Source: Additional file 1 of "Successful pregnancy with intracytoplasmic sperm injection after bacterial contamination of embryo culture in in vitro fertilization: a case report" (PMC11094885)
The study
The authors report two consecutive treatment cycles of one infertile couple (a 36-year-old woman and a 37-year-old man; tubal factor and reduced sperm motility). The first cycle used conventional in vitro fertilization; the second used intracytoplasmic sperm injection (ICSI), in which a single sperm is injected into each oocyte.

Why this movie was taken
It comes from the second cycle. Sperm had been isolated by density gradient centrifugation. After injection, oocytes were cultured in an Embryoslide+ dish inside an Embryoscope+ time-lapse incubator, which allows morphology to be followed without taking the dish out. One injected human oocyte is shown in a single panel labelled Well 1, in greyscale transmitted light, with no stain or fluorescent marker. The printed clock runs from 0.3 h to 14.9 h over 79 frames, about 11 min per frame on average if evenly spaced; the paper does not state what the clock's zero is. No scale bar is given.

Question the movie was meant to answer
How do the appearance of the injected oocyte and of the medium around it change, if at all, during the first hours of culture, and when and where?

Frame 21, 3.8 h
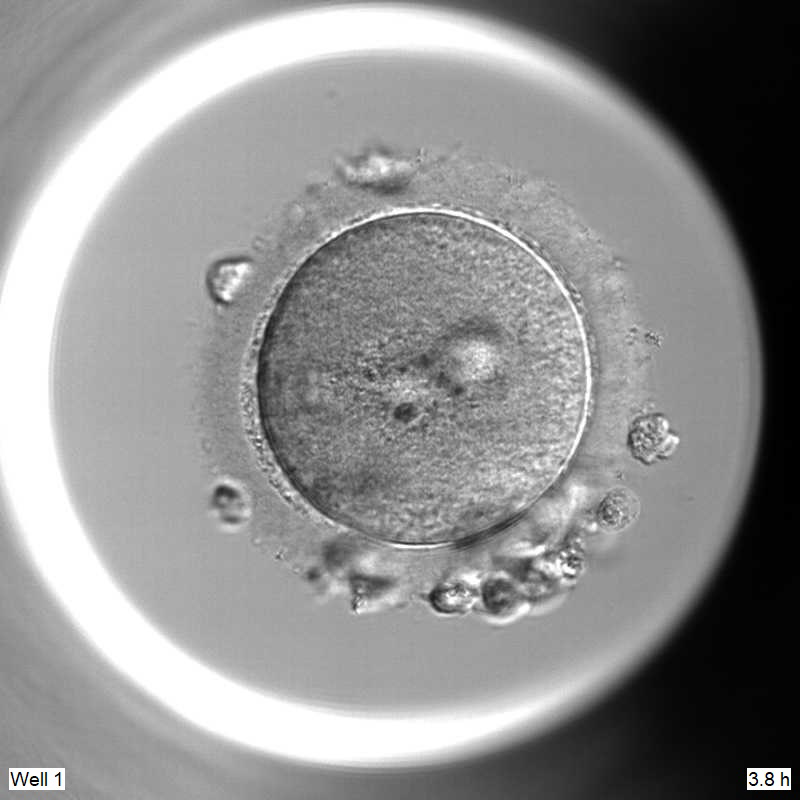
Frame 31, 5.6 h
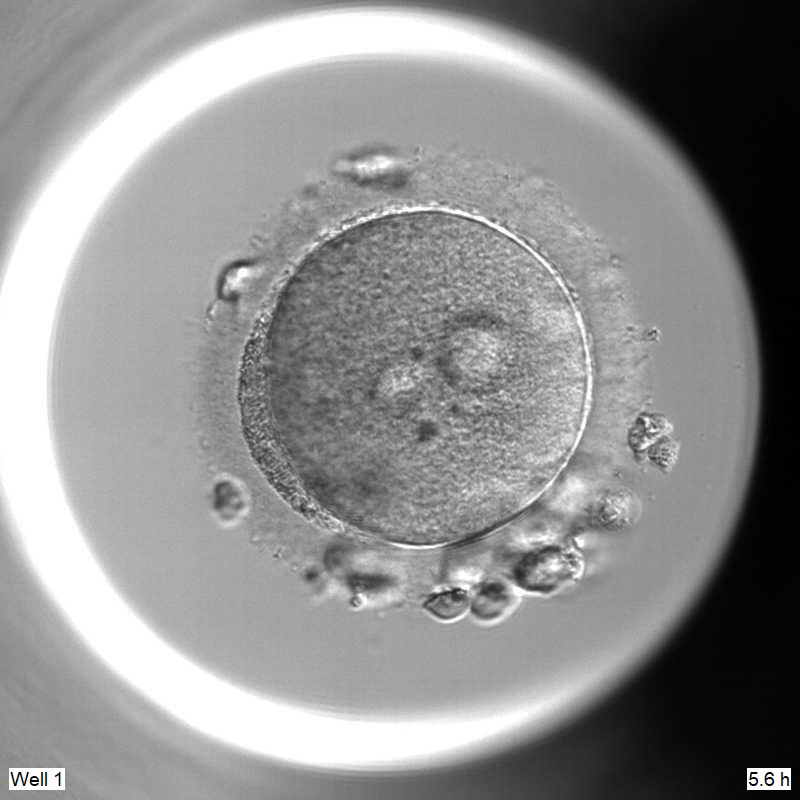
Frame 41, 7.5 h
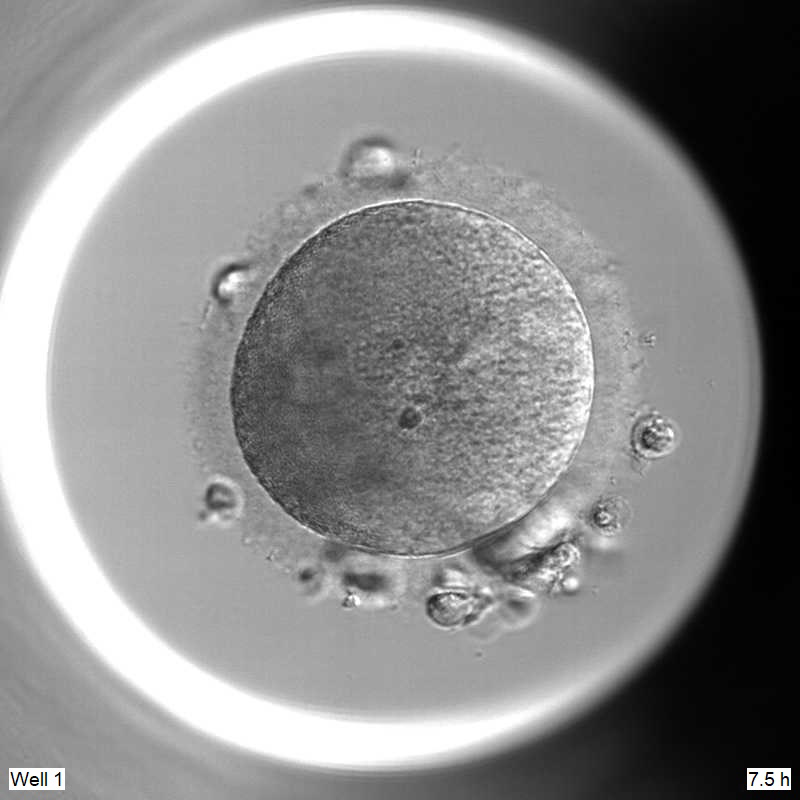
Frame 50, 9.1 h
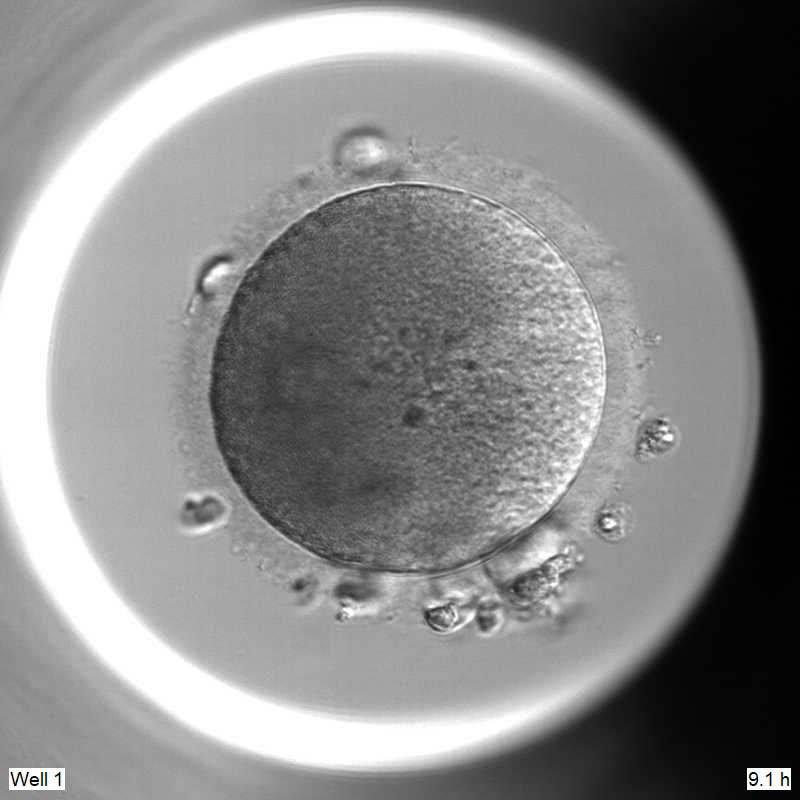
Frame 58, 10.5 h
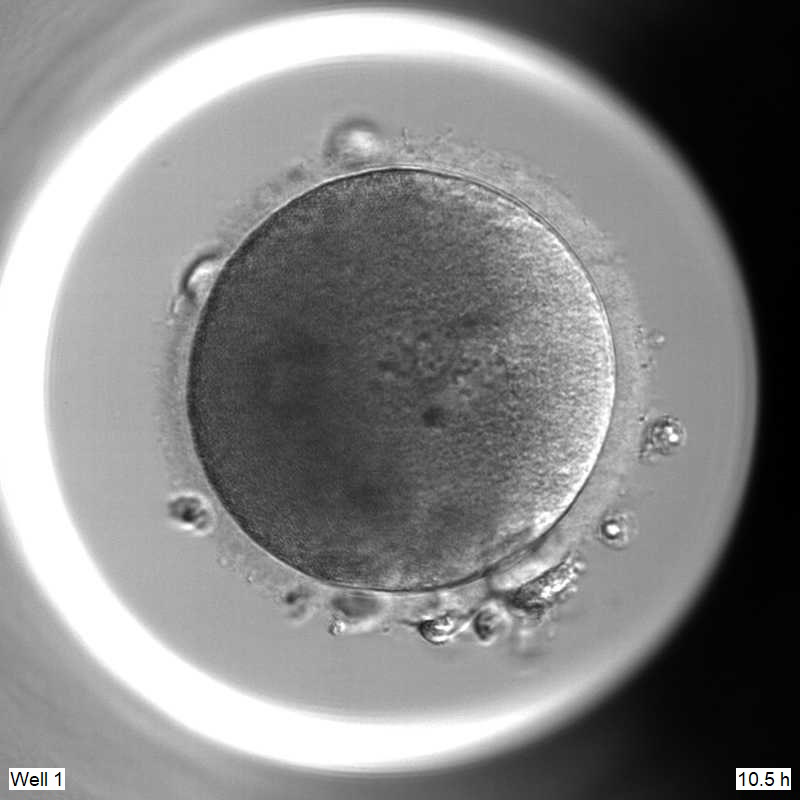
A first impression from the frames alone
The oocyte's border with the crescent disappears within about 0.7 h, as the two pale areas fade. The frames show a clear curved border between packed granules and cytoplasm at 6.2 h. It is blurred at 6.6 h and nearly gone by 6.9 h, after at least two hours of steady crescent thickening. Both pale areas lose contrast over the same interval, while the dark inclusion stays sharp, so loss of focus alone is unlikely. Gradual overgrowth above and below the oocyte should leave some border in the focal plane, so so fast a loss could mark local failure of the oolemma and entry of microbes into the cytoplasm. Scattering by granules spreading over the oocyte, or tilting of the border, remains possible. If it is a membrane failure, this is the best candidate time for oocyte death in the movie.

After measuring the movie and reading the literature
Egg border fades but stays traceable for longer
In one human egg the sharp edge next to a growing mass of bacteria seems to vanish by 6.9 hours on the clock, but a weaker edge can be followed, moving inward, until about 7.7 hours, and the film cannot tell bacteria covering the egg from bacteria breaking into it.

The deciding test, following the oocyte membrane through other focal planes or with a dye, cannot be run on the published film. Everything below concerns one oocyte in one plane.

The movie shows an oocyte after sperm injection with bacteria multiplying beside it; the paper cultured mainly E. coli. The first reader saw the border between the bacterial crescent and the oocyte vanish by 6.9 h and suggested that the membrane failed.

The fading is real. A sharp line at 6.2 h is gone to the eye by 6.9 h. The pale areas lose a little over a third of their contrast by then and two thirds by frame 45; the dark inclusion loses about a quarter. Rim and inclusion stay crisp, so focus is an unlikely cause.

The border itself lasts longer. Bacteria and cytoplasm differ in grain. Searching each frame independently, the grain step exceeds the 95th percentile of 252 control searches in 5 of 5 sectors through frame 37, 3 of 5 at frames 38-40, 2 of 5 at frame 41 and 4 of 5 at frame 42, about 7.7 h; thereafter in 0-2 of 5. On a stricter threshold it is present in only 0-2 of 5 sectors from frame 38. So the loss is staged, and late detection is modest.

What caused it is untested. The step weakens because the crescent side loses grain contrast, while grain just inside the oocyte does not rise, and central brightness falls smoothly. That favours a thickening layer of bacteria spreading over and under the oocyte. Three measurements go the other way: the edge does not broaden, as a tilting border should; the front moved faster in 3 of 5 sectors during frames 35-38; and pale areas faded much more than the inclusion. Cytoplasmic texture also grew steadily more persistent, perhaps slowing motion, but without a step to date a death. Bacteria entering a broken cell would produce a moving front too, so its survival does not exclude membrane failure.

The paper reports no border or timing and calls the infection intracytoplasmic; its figures show other material. Early frames show the mass filling a gap outside a visible oocyte edge, which sits badly with that wording for about the first six hours. The second movie cannot separate the compartments. The nearest other case opened, one contaminated embryo after ICSI in the same type of incubator, describes no such sequence.

Verdict: fading confirmed, abrupt disappearance not confirmed, membrane failure undecided.

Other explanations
(1) Oolemma failure with bacterial entry at about 6.2-7.5 h: about 30%. For: line and pale areas fade together; front faster in 3 of 5 sectors at f35-38; cytoplasmic texture becomes more persistent (centre lag-1 correlation 0.39 at f28-31, 0.46, 0.55, 0.61, 0.70 in successive four-frame blocks). A persisting texture front does NOT exclude it, since bacteria advancing into a broken cell would also make a front. Against: edge decay is staged; no rise of fine grain inside; persistence keeps rising to 0.87 at f68-71 without a step.
(2) Oocyte shrinkage, flattening or slow death with membrane still present: about 15%. For: inward front, increasing stillness. Against: no volume or viability measure.
(3) Focus or stage change: about 5%. For: image shift near f33. Against: sharp rim and inclusion.
(4) Bacteria within the cytoplasm from the start, as published: disfavoured up to about 6.2 h by the crescent lying outside a visible oocyte edge; a hidden inner population in other planes is not excluded.

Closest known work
Nearest: PMC11094885 (source, opened): same oocyte, bacterial overgrowth reported as intracytoplasmic. Left as new: the position of the crescent outside a visible oocyte edge early on, and the course of that edge. 
PMC11622401 (opened): Massilia timonae found in one of six embryo wells 19 h after ICSI, EmbryoScope+; same setting, different organism; the text describes no growth sequence beneath the zona and no membrane event (its figure was not viewed). 
PMC10024385 (passages only): contamination outcomes in IVF/ICSI; cites zona removal; no such imaging in the passages read. 
PMC10133736 and PMC10718558 (search abstracts only, not opened): granules in the perivitelline space, not described as bacterial.

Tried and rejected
My first draft claimed no acceleration of the front. That came from a smoothed tracker averaged over sectors including one it had lost (174-186 deg); independent detection contradicts it in 3 of 5 sectors, so the claim is withdrawn. The oblique-border version of my reading predicted broadening, which was not found. A combined script locked onto the rim and misplaced the inclusion before about f29; not used. Circle fits in a check are invalid for the same tracking reason. Fine/mid texture ratio is dominated by low signal after f40. The first patch correlation was repeated with larger regions. Exponential growth from crescent thickness was dropped: thickness in one plane is not volume. Ten searches; the last two returned nothing relevant, so absence in print is weakly tested.

